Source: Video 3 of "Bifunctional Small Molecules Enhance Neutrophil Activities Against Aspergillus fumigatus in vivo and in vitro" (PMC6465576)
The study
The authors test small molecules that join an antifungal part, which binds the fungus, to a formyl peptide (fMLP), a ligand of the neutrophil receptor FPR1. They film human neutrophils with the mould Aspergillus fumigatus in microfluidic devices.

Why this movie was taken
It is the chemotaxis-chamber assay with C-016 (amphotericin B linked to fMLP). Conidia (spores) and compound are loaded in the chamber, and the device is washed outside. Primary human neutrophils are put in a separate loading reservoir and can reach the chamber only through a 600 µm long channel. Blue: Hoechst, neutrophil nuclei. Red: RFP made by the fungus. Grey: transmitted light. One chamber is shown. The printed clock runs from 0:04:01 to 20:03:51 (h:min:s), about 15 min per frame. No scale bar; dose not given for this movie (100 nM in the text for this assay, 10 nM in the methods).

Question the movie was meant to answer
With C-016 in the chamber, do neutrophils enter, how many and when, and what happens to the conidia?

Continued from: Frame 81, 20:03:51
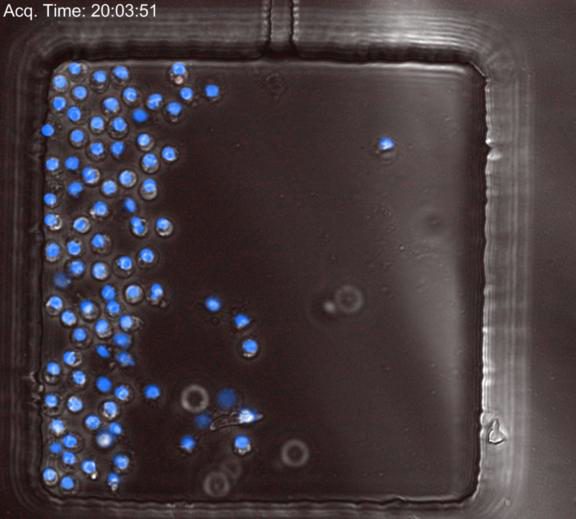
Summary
Human neutrophils sense formyl peptides through FPR1, and C-016 should turn conidia into sources of that signal by anchoring fMLP to fungal membrane through amphotericin B. At 0:04 the chamber holds about six separate conidia, one faintly RFP-positive, and no neutrophils. Three neutrophils are inside by 0:19, about ten by 0:34, roughly 30 by 1:19, 50 by 2:34 and 75-80 by 3:34; numbers then stay at 85-90 from about 5 h to the end. Early entrants crawl with tails, whereas later cells are mostly round, probably because ligand has evened out or FPR1 has desensitised. From about 5 h the cells increasingly crowd along the left wall, away from any visible fungal focus; the bias is small compared with individual movement in all directions. Movement itself fades: about six in ten cells shift more than 0.4 of a cell diameter per 15 minutes at 6 h, and about one in ten at 18-20 h. A minority break up or lose nuclear signal, and late nuclei are often small and round, consistent with ageing and apoptosis. No clear germ tube appears at any time.

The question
The movie answers the entry part clearly: neutrophils enter by 0:19, mostly within 3.5 h, reaching 85-90 in-focus cells from zero (0:04, 0:19, 0:34, 1:19, 2:34, 3:34, 5:04). Whether C-016 causes this is not settled. In the same study's Movie S1, without compound, neutrophils also enter, with roughly 20-25 visible at 105 min, and clump around RFP-positive fungus; in Movie S2, with C-001, about 15-20 are visible at 3 h. The higher number here is suggestive, but each is one chamber, and spore load differs greatly from S1.

The fate of the conidia is answered partly. Three spores vanish by 0:34 as neutrophils reach their sites, and at 0:49 a spore-sized body lies inside a neutrophil at one of them (probable phagocytosis). The RFP-positive spore is moved and left free several times to 3:04, is with a neutrophil at 3:19, and a body like it stays with one neutrophil from 6:49 to 20:03. No clear germ tube is seen, although a tapered, RFP-negative outline at the end is ambiguous. Growth appears restrained; killing, and whether neutrophils or amphotericin B restrain it, remain unresolved.

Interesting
First, one RFP-positive spore is repeatedly shifted by up to about seven cell diameters in 15 minutes and found free again (0:49 to 3:04). Neutrophils may pick up and drop it before one keeps it. In zebrafish, neutrophil-to-neutrophil transfer after complete conidial drop-off has been filmed (PMC6746390). Confidence is moderate that cells move it, low that it is ingested and expelled. One-minute imaging with a phagosome marker and inert beads would test this.

Second, the RFP-positive body held by a neutrophil late is about 1.5 times as wide as the free spore. A. fumigatus spores swell to almost double size before a germ tube emerges (PMC5422543), so this spore may have begun germination and stalled. Confidence is moderate for association, low for swelling and viability. Confocal sizing, a viability reporter and regrowth after neutrophil lysis would test it.

Third, neutrophils gather along one wall over hours without a visible fungal target. Net bias is only about 0.15 of a cell diameter per 15 minutes at 6 h, so a weak attractant, sticking at the wall, gentle flow or tilt could each suffice. Confidence is high in the pattern and low in the cause. Inert beads, a rotated device and LTB4-receptor blockade would separate these.

